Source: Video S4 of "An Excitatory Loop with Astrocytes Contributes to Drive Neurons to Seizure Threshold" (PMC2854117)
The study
The authors combine calcium imaging and patch-clamp recording, mainly in rat entorhinal cortex slices, to test whether astrocytes have a part in starting or sustaining epileptiform discharges.

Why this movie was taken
It belongs to a slice model using local NMDA stimulation. A slice from a Wistar rat (postnatal day 14-18), bathed in 100 µM 4-aminopyridine and 0.5 mM Mg2+, receives two brief NMDA puffs, 3 s apart, from a pipette in layer V. Neurons and astrocytes are loaded with the calcium dye OGB1-AM (brighter when calcium rises), shown in pseudocolour; one layer V neuron was also patched with an OGB1-containing pipette. Confocal, single panel, 356 ms per frame, clock at top left; no scale bar. The drawn line separates field A (near the NMDA pipette) from field B (surrounding region). Author-added marks: an orange circle gives pipette position and puff timing; a yellow circle is placed in field B; orange and yellow arrowheads point to astrocytes in fields A and B.

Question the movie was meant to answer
Do neurons and astrocytes in each field change their calcium after the two puffs, and if so, when and where?

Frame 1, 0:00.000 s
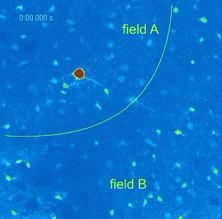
This is a living patch of rat entorhinal cortex, where layer V neurons are embedded among astrocytes. The neurons excite one another through glutamate, while inhibitory interneurons normally keep that excitation local. Here 4-aminopyridine blocks a subset of potassium channels, prolonging spikes and boosting transmitter release, and low Mg2+ weakens the voltage-dependent block of NMDA receptors, so the network is primed to discharge together. NMDA puffs should depolarise neurons near the pipette, bringing calcium in through NMDA receptors and voltage-gated channels. In other preparations, astrocytes sense released glutamate or ATP mainly through G-protein-coupled receptors and release calcium from internal stores, usually more slowly than neurons. The test is whether activity stays in field A or recruits field B, and which cell type responds first.

The slice appears to be at rest before stimulation: no puff mark is present, and most somata are only modestly above the background. The small, compact bright cells scattered through both fields are probably astrocytes, and the dimmer, broader somata probably neurons. The intense soma in field A, with thin processes, is almost certainly the patched neuron; its brightness largely reflects dye filled through the pipette. Dye loading also differs between the other cells, so only changes over time will report calcium signals.

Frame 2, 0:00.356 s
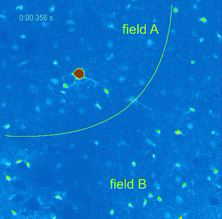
The network stays quiet over this 356 ms interval: no neuron or astrocyte in either field shows a calcium rise larger than frame-to-frame noise, and no puff mark has appeared. The same somata keep nearly the same brightness, including the small bright presumed astrocytes of field B and the dimmer presumed neurons around the patched cell.

This tells us that, although 4-aminopyridine and low Mg2+ make the neurons hyperexcitable, they are not discharging together at this moment. A synchronous burst would probably lift OGB1 fluorescence in many neurons within a single frame, because calcium enters quickly through voltage-gated channels and decays over several hundred milliseconds or longer. Isolated single spikes could still go undetected at this frame rate. The patched neuron is so bright that its display may be saturated, so its steadiness says little about its own calcium. One short interval is also too brief to rule out slow astrocyte oscillations.

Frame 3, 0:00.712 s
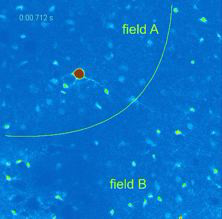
The network is still at rest before the puffs: neither the presumed neurons nor the presumed astrocytes of either field change calcium beyond frame-to-frame flicker, and no pipette mark has appeared. In field B, a few small somata look slightly dimmer or differently outlined than one frame ago, but their neighbours do not shift with them and none brightens steadily, so this is probably detection noise rather than calcium release or clearance.

The quiet baseline now spans three frames, about 0.7 s. Inhibition and the remaining potassium conductances are probably still holding the primed neurons below the point where recurrent excitation would recruit their neighbours. That makes this stretch a usable reference for the NMDA response, although it is still too short to show how often the slice discharges spontaneously or whether astrocytes oscillate on their own over many seconds.

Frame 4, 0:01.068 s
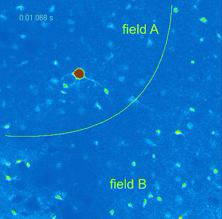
The slice remains at rest: no neuron or astrocyte in field A or field B raises its calcium beyond flicker, and the pipette has not yet been marked as firing. In field B, the brightest presumed astrocytes and the broad, dim presumed neurons around them keep their levels, with only small changes of outline that differ from cell to cell. The somata that looked altered one frame ago do not continue in any direction, which supports reading those changes as noise.

Quiet now spans four frames, about 1.1 s. Even with potassium channels blocked and NMDA receptors partly relieved of Mg2+, recurrent excitation is evidently not igniting a population burst here. Ambient glutamate is probably being kept low by astrocytic uptake, although this dye cannot show that. Any abrupt rise shared by many field A neurons after the puff would therefore stand out clearly from this baseline.

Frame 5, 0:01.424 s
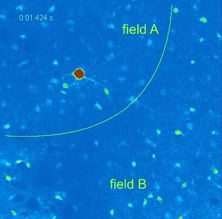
The slice is still at rest: neither the presumed neurons nor the presumed astrocytes change their calcium beyond flicker in either field, and no puff has been marked. In field B, the brightest presumed astrocyte and its compact neighbours differ only slightly in outline, with no shared direction of change.

The patched neuron offers one further clue. Its soma may be too bright to show a calcium rise, but the thin process running from it toward a nearby presumed astrocyte is far dimmer and so probably within the display range. That process also holds its level, which argues against a strong burst in this cell, though a single spike could be missed.

The baseline now covers five frames, about 1.4 s. Store release in astrocytes often builds over a second or more in other preparations, and no cell shows such a steady climb here, although slower or rarer oscillations remain possible.

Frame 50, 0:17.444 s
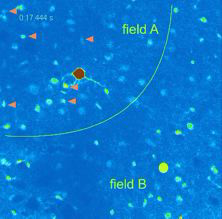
The neurons of both fields have discharged together: at 16.7 s, 0.7 s before this frame, field B neurons raised their calcium within one 356 ms step, and the patched neuron's processes and its field A neighbours rose in the same step. That abruptness fits synchronous spiking that opens calcium channels, and the author's circle in field B appears at that moment. Most compact, presumed astrocytes there barely change, and none is marked yet.

This followed a 12 s build-up. Field A neurons rose as the pipette mark appeared at 5.0 s, climbed until about 7 s and stayed raised; only one mark is shown, and no separate response to the second puff stands out. Marked field A astrocytes then rose one by one, from 6.4 s to 16 s. Field B neurons gave only small, brief rises shared with field A, the largest at 14.6 s, as if bursts kept starting and were contained, probably by inhibition. In the same study's single-puff recording, field A neurons recover within about 10 s and astrocytes stay silent. Astrocytes therefore preceded full recruitment, perhaps releasing glutamate that helps neurons overcome inhibition, but persistent neuronal excitation could also explain it.

Some marked astrocytes were dim at rest, so resting brightness was a poorer guide to cell type than I suggested.

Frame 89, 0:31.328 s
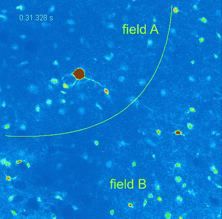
The discharge has become sustained, and field B astrocytes have responded to it. After sagging slightly from their first step, neurons of both fields rose together again at 18.5-18.9 s, higher than before, and held a plateau until about 27 s. This resembles the tonic phase of seizure-like discharges described in this preparation (PMC4751973). Their calcium has since fallen slowly, with small rises shared by both fields about a second apart, the latest in the frame before this one, so the network is still firing and beginning to burst rhythmically.

Most field B astrocytes began to rise between about 18 and 20 s, some 1-3.5 s after the first neuronal step. At least ten compact somata are now high, one at the top of the display, and fine processes around a few support an astrocytic identity. Glutamate or ATP released during the discharge probably drove receptor-triggered release from internal stores; spread between astrocytes could contribute. One marked field B astrocyte is already dropping.

In field A, two marked astrocytes have dimmed, as expected once stores stop releasing and pumps clear calcium, but others stay raised, including the one beside the patched neuron. A compact cell at the end of its process, which rose only at about 18.5 s, is also high. The astrocyte response thus began before recruitment in field A and after it in field B.

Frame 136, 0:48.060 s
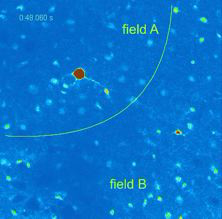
Neurons of both fields are firing in rhythmic, synchronous bursts while most field B astrocytes recover. About 14 shared neuronal rises occurred between the last view and this frame, slowing toward one every 1.4 s; each is a quick rise and a slower fall, and the latest came 0.7 s ago. The patched neuron's processes rise in step. This matches the clonic afterdischarges that follow the tonic phase in this preparation (PMC4751973): recurrent excitation probably ignites each burst, and potassium currents, inhibition or transmitter depletion may end it. The neurons' average calcium has fallen but stays well above rest.

Many marked or compact field B astrocytes that were high at 31 s have dimmed, including several near the lower edge of the field and one beside the brightest astrocyte. They do not follow individual bursts. Store release has probably waned even though the neurons still discharge, letting SERCA and plasma-membrane pumps lower cytosolic calcium.

Recovery is uneven. The brightest field B astrocyte and some cells near the field boundary remain high, perhaps through continuing release. In field A, the astrocyte beside the patched neuron has dropped below its resting level, and the compact cell at the end of its process has fallen less. Such differences argue against uniform bleaching as the whole explanation.

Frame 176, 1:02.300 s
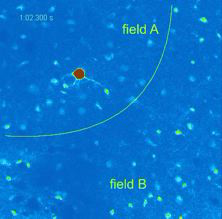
The rhythmic afterdischarge continues while slow astrocytes come down. Neurons of both fields burst together about ten times since 48 s, roughly every 1.4 s, most recently about 1.1 s ago, and their calcium has been falling since that burst. The patched neuron's thin processes rise and fall with them, so that cell takes part. The bursts are separated by a regular pause, probably the time the network needs to recover from adaptation or transmitter depletion.

The brightest field B astrocyte left the top of the display at about 53 s and by about 60 s had fallen to a level shared by several other compact cells. Its earlier brightness therefore probably included lingering calcium, not heavy dye loading alone. Two astrocyte-like cells just outside the field boundary and the compact cell at the end of the patched neuron's process have dimmed too, while many neighbours barely change. That selectivity fits cells ending store release at different times, with pumps and uptake into stores clearing calcium, better than uniform bleaching. One marked astrocyte near the lower edge of field B, already recovered, brightened again for about a second near 61 s, so its stores can still release calcium.

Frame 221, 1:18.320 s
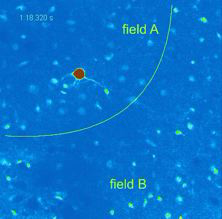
The neurons are still in rhythmic afterdischarge, and one field B astrocyte has become active again. Both fields burst together about twelve times since 62 s, still about every 1.4 s and with no sign of stopping; the latest burst was 0.7 s ago, and neuronal calcium does not return to rest between bursts. Such regularity suggests that excitation and the processes that end each burst have settled into a stable cycle.

The marked astrocyte near the lower edge of field B, which had recovered, raised its calcium again at about 69-71 s and once more from about 76 s, and it is high now. Each episode lasts seconds and spans several neuronal bursts, as expected if its stores refill and release again under continuing transmitter input, although spontaneous oscillation is possible.

Other astrocytes are still declining: the compact cell paired with a broader soma in the lower part of field B has dimmed clearly since 62 s, and the brightest field B astrocyte and a few nearer the boundary slightly. Pumps are probably removing the remaining calcium, although some bleaching could contribute to such small falls.

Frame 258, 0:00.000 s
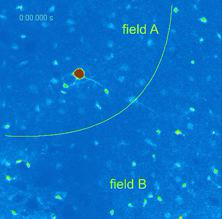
The clock has returned to zero, so this is the resting slice shown again, not a sudden recovery; the recording ended at about 91 s with the neurons still discharging. Against this baseline, several broad somata in field B and around the patched cell in field A are near background at rest but stood out clearly at the end. Both fields had burst together about nine more times since 78 s, still roughly every 1.4 s and last at about 90 s. Their raised calcium therefore reflects repeated bursts arriving before the previous load is cleared, and the recording stops before the discharge ends.

Astrocytes stayed individually active. The marked one near the lower edge of field B fell back to rest by about 81 s, while a marked one in field A, below the patched neuron, rose slowly to a second peak near 87 s and recovered.

Many compact, presumed astrocytes are brighter at rest than at the end, including the one beside the patched neuron and several in field B. Their main response had ended; lower resting calcium, bleaching or slight focus drift may explain the undershoot. Opposite changes in neighbouring cells, with an unchanged background, argue against a uniform brightness shift.

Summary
Neurons primed by 4-aminopyridine and low Mg2+ excite one another, and astrocytes sense the resulting activity and respond more slowly. The slice was quiet until the pipette mark appeared at 5.0 s, when field A neurons raised their calcium; marked field A astrocytes followed one by one from 6.4 s. Field B neurons gave only small, brief rises, shared with field A. At 16.7 s neurons of both fields, including the patched cell's processes, brightened within one 356 ms step, as expected of synchronous spiking that opens calcium channels. A second shared step at 18.5-18.9 s led to a plateau lasting until about 27 s. After that the neurons burst together rhythmically, settling to one burst every 1.4 s, until the recording ended at about 91 s. This sequence resembles the tonic phase and clonic afterdischarges described in this preparation (PMC4751973).

Most field B astrocytes rose between about 18 and 20 s. The brightest stayed at the top of the display until about 53 s. At least ten were high at 31 s, and most had declined by 48 s and the rest by about 60 s, although the neurons kept bursting. A marked astrocyte in each field later rose again.

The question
Yes: both cell types in both fields change their calcium, but in a different order. In field A, neurons rose with the puff mark and marked astrocytes 1.4-11 s later, before full recruitment. In field B, neurons showed small early transients, rose strongly at 16.7 s, and astrocytes followed some 1-3.5 s later.

The movie answers this well for timing. Only one pipette mark is shown and no separate response to the second puff can be distinguished, so the effect of each puff remains unresolved. In the study's single-puff movie, field A neurons recover within about 10 s, astrocytes stay silent and no sustained discharge follows. Astrocyte activity before the spread does not prove it caused the spread, because the second puff also excites neurons more.

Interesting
1. Neurons burst in synchrony across both fields for over a minute, but astrocytes do not follow single bursts, and most recover while bursting continues. Desensitised receptors or depleted stores may explain this, as may weaker transmitter release in bursts than in the plateau. I am confident of the pattern, less of its cause. Puffing a metabotropic agonist during the bursts would show whether astrocytes can still respond.

2. Astrocyte responses differ widely. One field B cell stays at the display ceiling for about 35 s, while others fall much sooner, and one near the lower edge of field B rises again at about 61, 69 and 76 s. Cells may differ in receptor drive or store refilling. The differences are clear; blocking IP3 receptors or store-operated entry, with unsaturated imaging, would test the cause.

3. Several astrocytes settle below their starting level. The one beside the patched neuron drops by about 42 s and then stays flat for nearly 50 s while the background is unchanged, which fits gradual bleaching poorly. This could be a true undershoot from strong pumping or store uptake. I am only moderately sure, because focus drift remains possible. A ratiometric or lifetime calcium measurement would separate these.

